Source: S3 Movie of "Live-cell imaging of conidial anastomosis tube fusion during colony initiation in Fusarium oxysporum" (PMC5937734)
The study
The authors use live-cell imaging to examine how microconidia (small asexual spores) and the young germlings they form behave in different liquid media. They score germination, attachment to the glass, and conidial anastomosis tubes (CATs), cell protrusions distinct from germ tubes that can connect neighbouring cells.

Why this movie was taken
It shows one medium condition, 1% potato dextrose broth supplemented with 25 mM NaNO3, after 12 h at 25°C in a borosilicate glass-bottomed chamber. The strain is presumably wild-type 4287, used unless otherwise specified. Single panel, transmitted light (brightfield or DIC; the caption does not say which), with no fluorescent marker. One image per second for 60 s; the clock is printed at top left. Scale bar 10 µm. The white circles were added by the authors; this movie's caption does not explain them.

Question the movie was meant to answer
In this medium, do the spores and germlings move or stay in place over one minute, and how are neighbouring cells arranged relative to each other, including inside the circles?

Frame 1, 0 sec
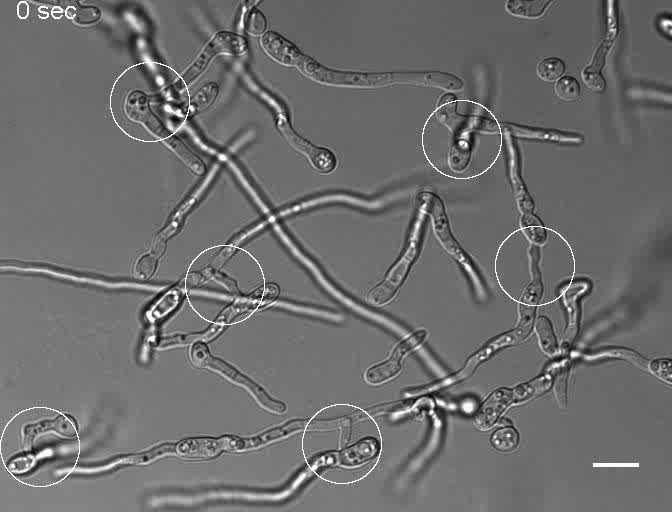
These are young Fusarium oxysporum germlings, each a microconidium that has taken up water, swollen and pushed out one or more germ tubes. A germ tube extends by delivering wall material and membrane to its tip, and spores usually hold to a surface through secreted adhesive material. Conidial anastomosis tubes (CATs) are a separate kind of outgrowth: in related fungi they are thinner and shorter than germ tubes, home toward a neighbour and fuse, so that cytoplasm can be shared.

After 12 h in dilute broth with nitrate, most cells here have germinated, and many germ tubes are several spore lengths long, while a few round spores have no visible tube. Granules and probable vacuoles fill many cells. Some hyphae blur as they leave the focal plane, so they probably grow up into the medium, and some crossings may be simple overlap.

In the lower central circle, a narrow bridge about 6 µm long joins a spore body to a neighbouring germling's hypha, as expected of a CAT. In the right-hand circle, a slender tube links two cells end to end. Contact is clear, but fusion is not proven without cytoplasm or organelles seen crossing. The coming minute tests whether these cells are anchored: loose ones should jiggle or drift, while attached or bridged ones should hold position.

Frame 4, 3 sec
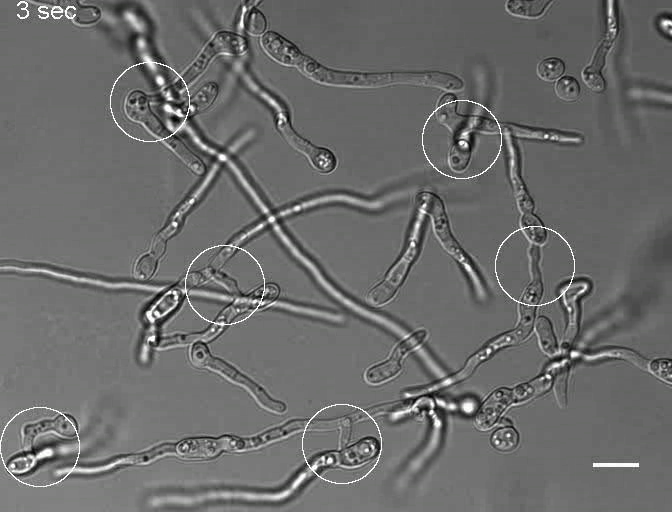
The in-focus germlings hold their positions over these three seconds, as expected if they are anchored to the glass or held within a network of touching neighbours. The bridges in the lower central and right-hand circles keep the same length and angle, and the cells they join do not shift relative to each other. Bridging cannot be the whole explanation, because the two round spores without germ tubes, which touch only each other, also stay put. A loose spore of this size should wander by roughly half a micrometre or more from thermal motion in this time, so adhesion is the likelier cause, though three seconds is a short test. The blurred hyphae above the focal plane move by no more than about 0.2 µm, too little to tell a slight sway from none.

No tip visibly advances, which says little about growth, since germ tubes typically extend far too slowly to show in seconds. A small dark granule in the germ tube just below the mid-left circle stays in place against the wall. No organelle is seen crossing a bridge, so fusion remains unproven.

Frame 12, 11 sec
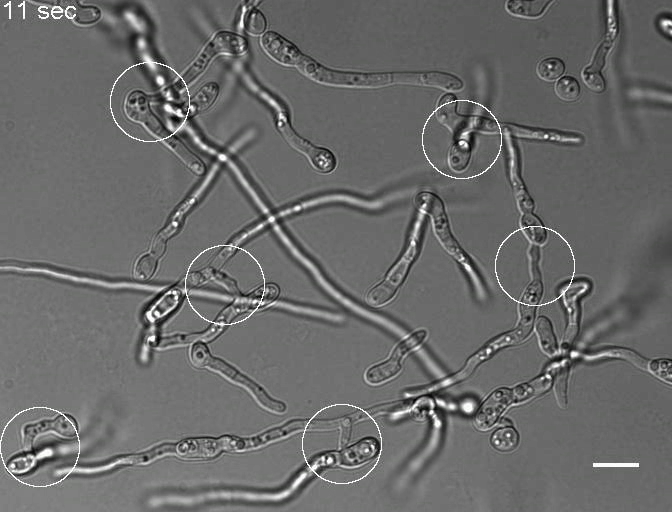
The in-focus germlings stay anchored for another eight seconds, which strengthens the case for adhesion. A loose spore of this size, even one slowed by lying against the glass, should diffuse by about a micrometre in that time, yet the two touching round spores without germ tubes keep their places. Cell-wall adhesive on the glass is the probable cause, though the movie cannot show it. The bridges in the lower central and right-hand circles also hold their length and angle. The cells beside them are just as still without a bridge, so this does not show that the bridges bear load or have fused.

One organelle does move. In the long upper germling a round inclusion about 7 µm behind the tip creeps forward by about 0.4 µm, then jumps back by about 1.5 µm between 7 and 9 sec. That abrupt, two-way movement would fit motor-driven transport: in other filamentous fungi kinesin-3 and dynein carry endosomes both ways along microtubules (PMC4148197), though this inclusion is unidentified and could be a small vacuole. The tip itself does not advance, and nothing visibly crosses a bridge.

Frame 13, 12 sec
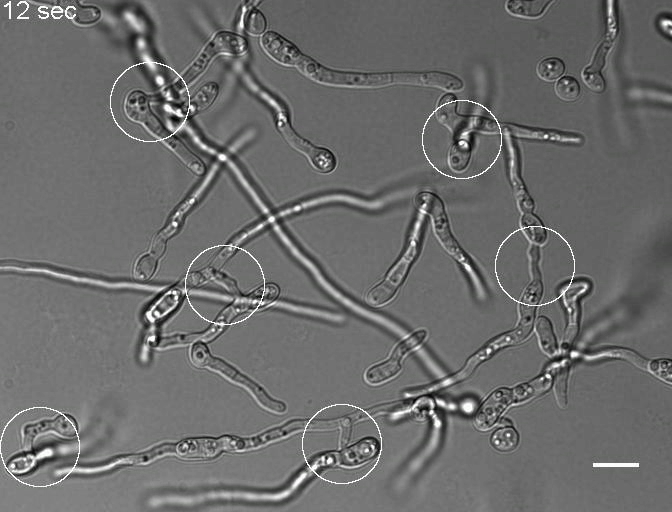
The germlings do not visibly change in this second. The two touching round spores without germ tubes keep their spacing, and the slender tube in the right-hand circle still joins its two cells with the same slight waviness. That fits continued anchoring, but one second adds little to the test.

Inside the cells, the large inclusions, probably vacuoles or lipid bodies, keep their places, including the dark round one in the oval spore of the upper-right circle. Any granule shifts are no larger than frame-to-frame flicker, so there is no sign of bulk cytoplasmic flow along the bridged cells. This does not rule out fusion, because fused cells need not stream constantly.

That oval spore meets its neighbour through a short, highly refractile neck. The neck probably tilts out of the focal plane, so it could be a CAT or a germ tube passing over the neighbour; this view cannot separate the two.

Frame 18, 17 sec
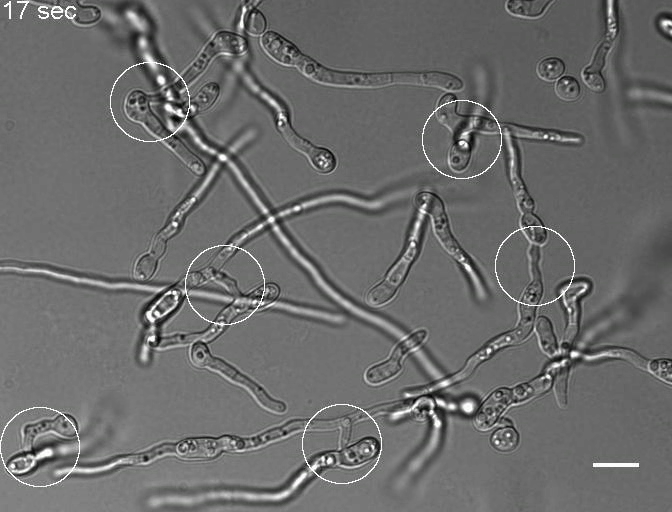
The in-focus germlings and the two round spores without germ tubes still hold their places, but the long blurred hypha that runs down from the upper-left circle now sways. Its far end swings sideways by about 0.6 µm in five seconds, nearer parts swing less, and the stretch on the other side of the upper-left circle moves the opposite way. The hypha is therefore rocking like a stiff rod about one holding point, close to where it crosses another blurred hypha just below that circle. A walled tube under turgor would move this way if it were held at one place and otherwise stood free in the medium, nudged by thermal agitation or faint currents. Adhesion here thus belongs to the cells lying on the glass, not to every hypha that grows up from it.

The swinging hypha slides past the short germling in the lower middle without moving it. That is good evidence that the two lie at different heights and that this crossing is not a fusion.

No sharp tip advances measurably. Growth at 1 µm per minute would have added nearly 0.3 µm since the start, enough to show, so these tips are growing more slowly than that.

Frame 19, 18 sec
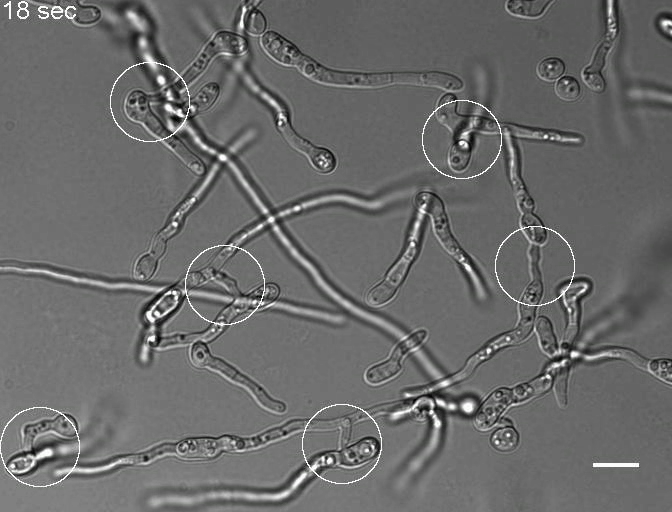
The germlings stay anchored through this second: no cell shifts, no tip visibly advances, and the oblique link in the mid-left circle keeps its curve and both apparent contacts. One more second adds little to the adhesion argument.

The long germling near the top centre shows a thin line crossing its germ tube, probably a septum, the cross-wall that divides a hypha into compartments. If so, this germling has probably gone beyond simple tip extension and completed at least one round of nuclear division, since septation usually follows mitosis in filamentous fungi. Septa in related fungi have a central pore that can let cytoplasm through, but this view cannot resolve one. The dark granule on the spore side of the line stays where it was, so it provides no evidence of flow toward or through the septum.

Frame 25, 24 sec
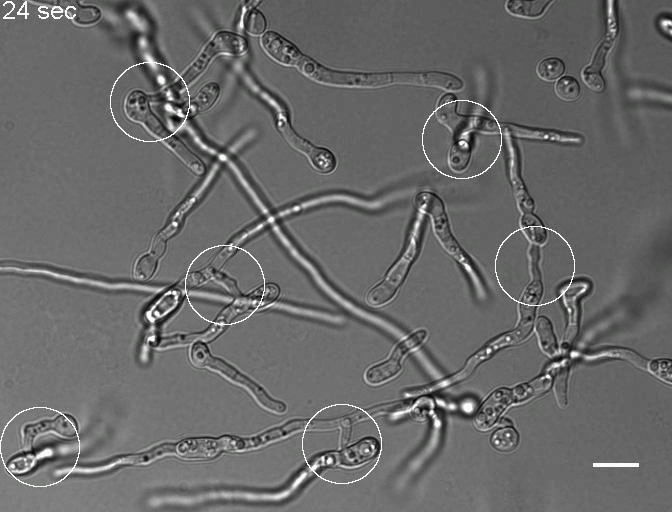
The in-focus germlings and the two round spores without germ tubes stay anchored for another six seconds, while the long blurred hypha keeps rocking, its free end swinging back and forth by about 0.4 µm. Each apparent link in the circles keeps its length and contacts. The simplest reading is still that cells on the glass are glued there and hyphae above it are free.

In the lower-left circle, a short cell sends a narrow, sharply bent outgrowth down to a bright, refractile spore. The bend would fit a CAT turning toward its neighbour, but its growth happened before this movie, so homing is a guess. In this species CATs grow toward partners whereas germ tubes tend to avoid them (PMC8780837), which makes the bend suggestive. Nothing visibly crosses at the contact, leaving fusion unproven.

The probable septum in the long upper germling stays in place, as a cross-wall should. The sharp tip of that germling has not measurably advanced, although 1 µm per minute would have added 0.4 µm since the start, so any growth is slower than that.

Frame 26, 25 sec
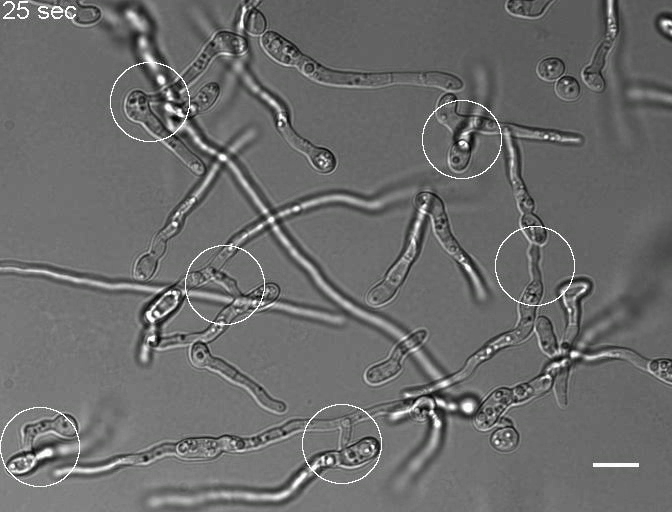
The germlings and ungerminated spores stay anchored through this second: no cell shifts, no tip visibly advances, and the contacts in the circles are unchanged. Granule differences inside the cells are no larger than flicker, so there is no sign of bulk flow. One second adds little to the adhesion argument.

The upper cell of the linked pair in the right-hand circle seems to carry two kinds of outgrowth. From one end it sends a wider, granule-filled tube, probably its germ tube, toward the germling in the upper-right circle; from the other, the slender, smoother tube that meets the lower cell. That contrast supports reading the slender one as a CAT, although a thin germ tube that happened to reach a neighbour could look similar. The wider tube ends at or beneath the side of the other germling's tube. Its tip brightens as if leaving focus, so this may be overlap rather than contact.

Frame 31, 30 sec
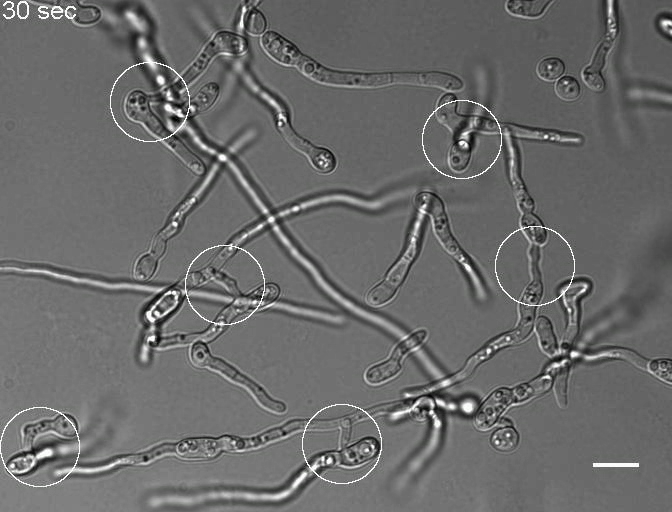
The in-focus germlings and the touching pair of round spores stay anchored, and their stillness now extends to half a minute. Even slowed by the nearby glass, a loose round spore about 5 to 6 µm across should have wandered roughly 2 µm by now, so adhesion remains the simplest reading. The links in the circles are equally still. The long blurred hypha, by contrast, swings back by about 0.3 µm at its free end, which shows that motion of this size would be seen in the spores if they were loose.

The two germlings that meet in a V near the centre, outside the circles, also keep their angle. One tube brightens and loses its sharp edges toward the meeting point, so it probably leaves the plane of its neighbour there, and overlap is as likely as a joined contact.

No sharp tip measurably advances, although 1 µm per minute would have added 0.5 µm since the start, so these tips grow more slowly than that. There is no sign of bulk flow or of transfer across a bridge.

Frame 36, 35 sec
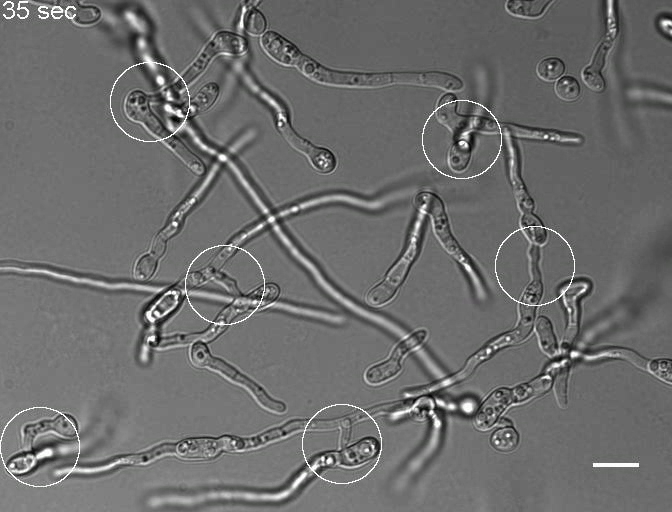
The in-focus germlings and the touching round spores stay anchored for another five seconds, and the apparent links in the circles keep their length and contacts. The long blurred hypha again drifts by about 0.3 µm at its free end, and the hypha overlying the mid-left circle shifts by about 0.2 µm while the cells beneath it stay still. That overlying hypha is therefore not joined to the linked cells, so it can be discounted when judging their contacts.

The germling just below the mid-left circle, which abuts a neighbour but shows no visible bridge, has a thin line across its germ tube, probably a septum like the one suspected in the long upper germling. If so, young cells here are dividing into compartments whether or not they have a visible bridge, which would fit germination and nuclear division proceeding independently of CAT formation. A vacuole boundary could look similar without a wall or nuclear stain.

No sharp tip measurably advances. Inclusions show no directed flow, and none visibly crosses a link, so fusion remains unproven.

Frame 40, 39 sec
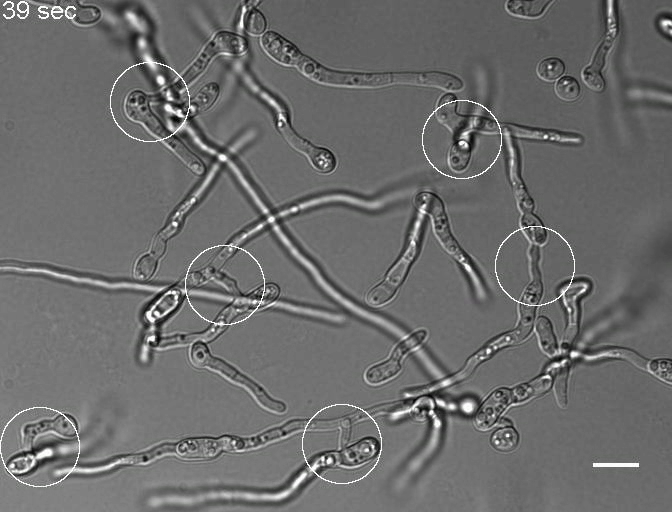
The in-focus germlings and the touching round spores stay anchored for another four seconds, while the free end of the long blurred hypha moves back and forth by about 0.2 to 0.3 µm. Cells and apparent links in the circles keep their positions, so adhesion to the glass still explains the stillness of the cells lying on it.

The germling between the two upper circles keeps a cluster of bright, refractile inclusions in its round spore body, while the adjoining germ tube looks smoother. These may be lipid bodies or small vacuoles. If they are lipid, this spore has not exhausted its reserves, although fungal germlings elsewhere draw on stored lipid and the broth also supplies nutrients. The cluster does not move toward the tube, so no bulk flow is visible.

No sharp tip has advanced measurably since the start, although 1 µm per minute would have added about 0.65 µm. That rate was probably too generous: the long upper germling is about 46 µm long after 12 h, so it needed an average of only about 0.06 µm per minute, or somewhat more after a lag before germination.

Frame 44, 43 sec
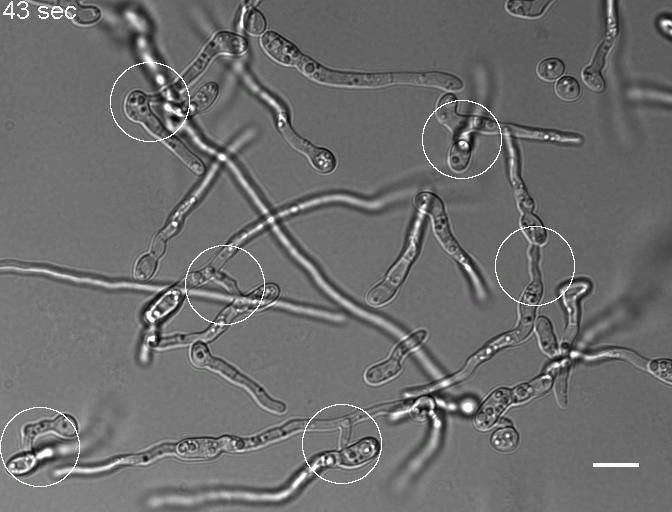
The in-focus germlings and the touching round spores stay anchored for another four seconds, and the apparent links in the circles keep their length and contacts. The long blurred hypha keeps rocking by about 0.3 µm at its free end, so the medium still nudges what is not glued down.

The right arm of the central V carries a few dark granules, roughly 1 µm across, that keep their places. Granules this size would probably jiggle visibly in a watery fluid, so they are probably held by crowded cytoplasm or the cytoskeleton, or wedged between vacuoles. Not every inclusion is so fixed: the dark granule in the germling below the mid-left circle shifts by about 0.15 µm along its tube. The left arm shows a smooth, clear region toward its rounded end, probably a vacuole; in other filamentous fungi, vacuoles often enlarge in older parts while cytoplasm concentrates toward the growing tip. Slight changes in the bright texture of its narrow part show no consistent direction, so they are not evidence of flow.

No sharp tip measurably advances, and nothing visibly crosses a link, leaving fusion unproven.

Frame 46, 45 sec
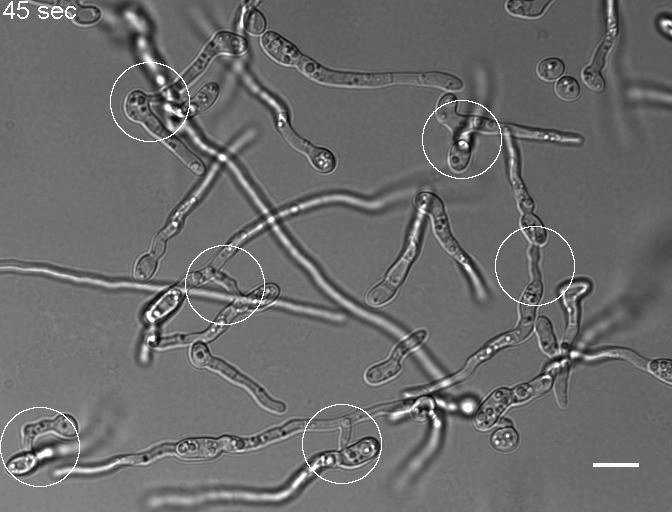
The cells on the glass stay anchored for another two seconds, but one spore in the upper-left circle does not. The oval spore there rocks by about 0.2 µm, in step with the blurred hypha beside it, while the round spore body and its germ tube in the same circle stay still. The oval spore is therefore probably held by the swaying hypha, either stuck to it or its parent spore, and not by the glass.

The circle holds an arrangement not yet described. The round spore body with dark inclusions has put out a wide germ tube away from the group, while on its other side a narrower outline runs toward the tube of the germling above. The oval spore points a short neck into the same spot. That convergence would fit CATs linking neighbours, and the germ tube leading elsewhere would fit one cell making both kinds of outgrowth. The hypha crosses just there, and its bright, defocused image hides the possible junctions, so neither contact nor fusion can be established. The independent rocking argues against a short, stiff bridge between the oval spore and the still cells. No sharp tip measurably advances.

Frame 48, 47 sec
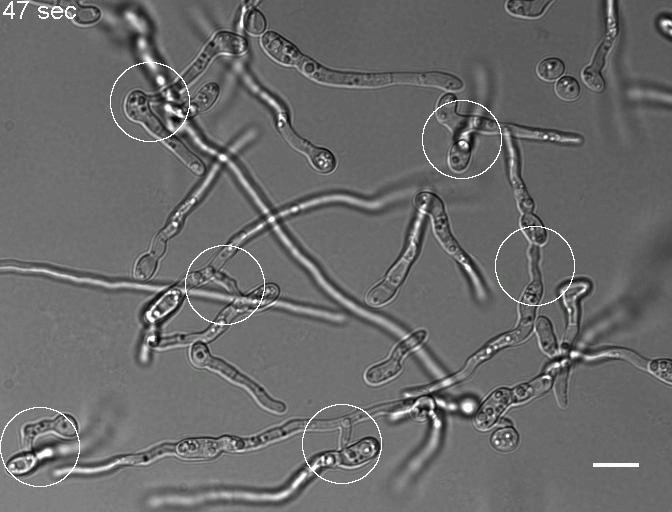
The in-focus germlings and the touching round spores stay anchored for another two seconds, and no sharp tip measurably advances. The free end of the long blurred hypha swings by about 0.3 µm in the same time, so the stillness of the other cells is not for want of agitation. The apparent links in the circles are unchanged, and small changes in bright texture inside the left arm of the central V show no sign of directed flow.

The long germling whose tube reaches the lower central circle appears to have germinated from both ends, because its swollen, inclusion-filled body, probably the original spore, continues into a tube on each side. If so, this cell set up two growth sites, and one tube now meets the bridge more than 20 µm from the spore body. CAT-like contact here would therefore not be limited to spore bodies lying side by side. The static bridge does not show which partner started it, and nothing visibly crosses it, so fusion remains unproven.

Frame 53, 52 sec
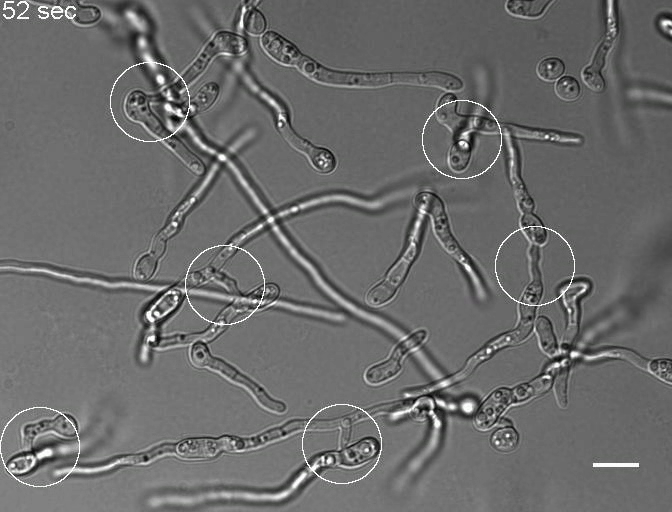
The in-focus germlings and the touching round spores stay anchored for another five seconds, and the apparent links in the circles keep their contacts. The free end of the long blurred hypha swings out by about 0.6 µm in the last two of these seconds, one of the fastest swings so far, and the glued cells beside it do not respond. No sharp tip measurably advances, and inclusions in the central V show no directed flow.

The lower-right cluster, outside the circles, brings several cells together. A granule-filled germling, a short oval cell, a hooked germling and a long thin tube from a cell farther right all converge near one spot, where blurred hyphae also rise out of focus. Mutual attraction could produce this, but so could spores that settled close together and grew across each other. The thin tube spans roughly 15 µm and could be a germ tube or a long CAT. The bright overlap hides the junctions, so convergence alone does not establish contact or fusion.

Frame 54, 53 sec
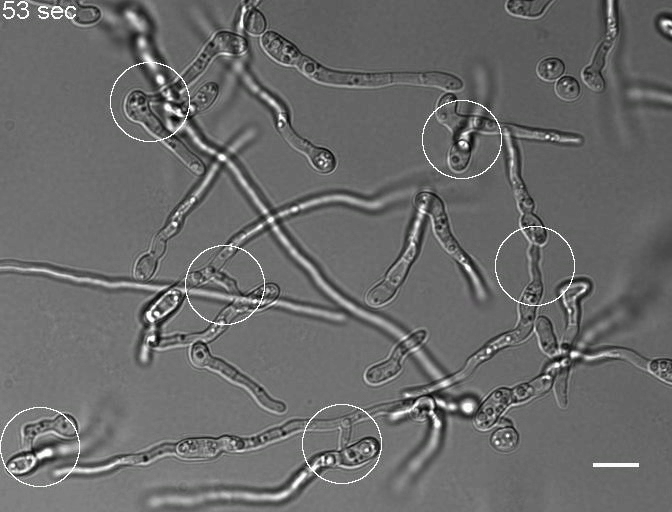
The germlings and ungerminated spores stay anchored through this second. No cell shifts, no sharp tip advances, and the apparent links in the circles keep their contacts. Inclusions in the central V, including the small dark granule near the rounded end of its left arm, hold their places within flicker, so there is no sign of directed flow. One second adds little to the adhesion argument.

The short germling that crosses the blurred hypha spans only about 16 µm, with a narrow waist between two wider lobes, while other germlings here extend well over 40 µm after the same 12 h. It probably germinated later or grew more slowly, with the waist perhaps marking where its tube left the spore. Such uneven timing would put spores, short germlings and long hyphae side by side, but a single minute cannot separate late germination from slow growth.

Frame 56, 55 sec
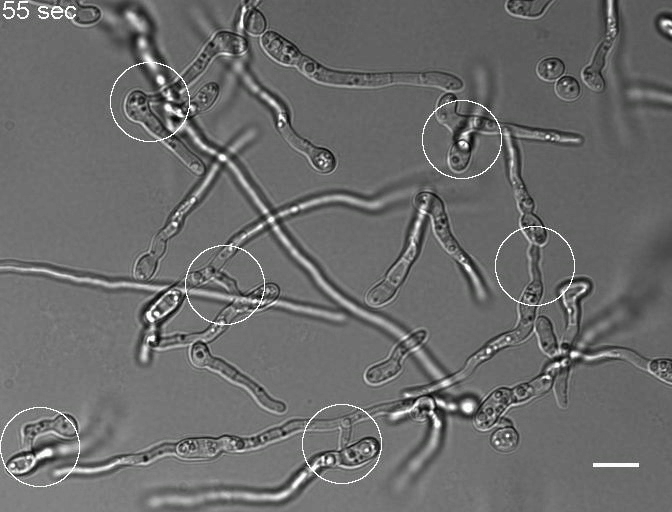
The in-focus germlings and the touching round spores stay anchored for another two seconds, while the free end of the long blurred hypha eases back by about 0.15 µm. No sharp tip measurably advances, and the oblique link in the mid-left circle keeps its curve and both apparent contacts.

In the left arm of the central V, a thin, slightly curved line closes off the rounded end from the clear region behind it, and it holds its place. If that region is a vacuole, the line is probably its membrane pressing against the denser cytoplasm of the end. A young septum could look similar, although septa usually run straighter across the tube. Small specks beside the line vary in contrast no more than flicker, so they show neither streaming nor particles moving within a vacuole. Nothing visibly crosses a link, so fusion remains unproven.

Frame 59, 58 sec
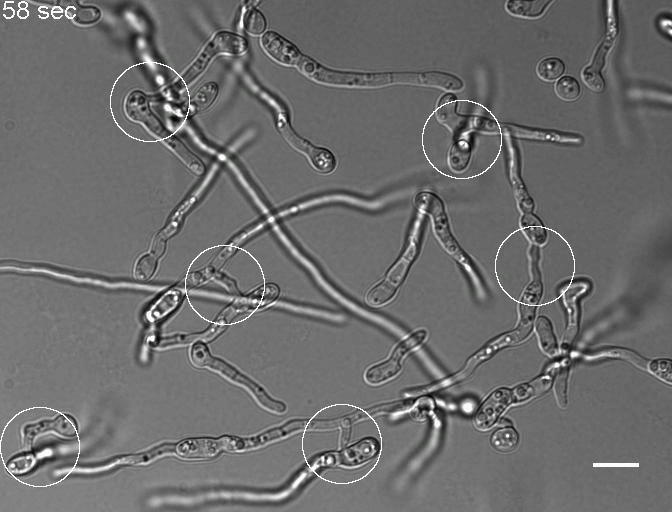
The in-focus germlings and the touching round spores stay anchored for another three seconds, while the long blurred hypha drifts back by about 0.2 µm at its free end. The apparent links in the circles keep their contacts and no sharp tip measurably advances. Stillness now spans nearly the whole minute. A loose round spore, even slowed by the glass, should have wandered roughly 2.5 µm by now, yet the touching pair has moved less than 0.1 µm, so adhesion remains the best explanation for the cells on the glass.

The germling between the upper-left and mid-left circles has a smooth, pale spore body, while bright granules lie farther along its tube, beyond a narrow waist. This germling has probably moved much of its cytoplasm and reserves into the tube as a vacuole enlarged in the spore, which in other filamentous fungi helps supply a growing tip. The germling between the two upper circles shows the opposite pattern, with inclusions kept in the spore, so cells here probably differ in how far they have emptied. The granules do not move steadily along the tube, so any such transfer is too slow to see here or already over.

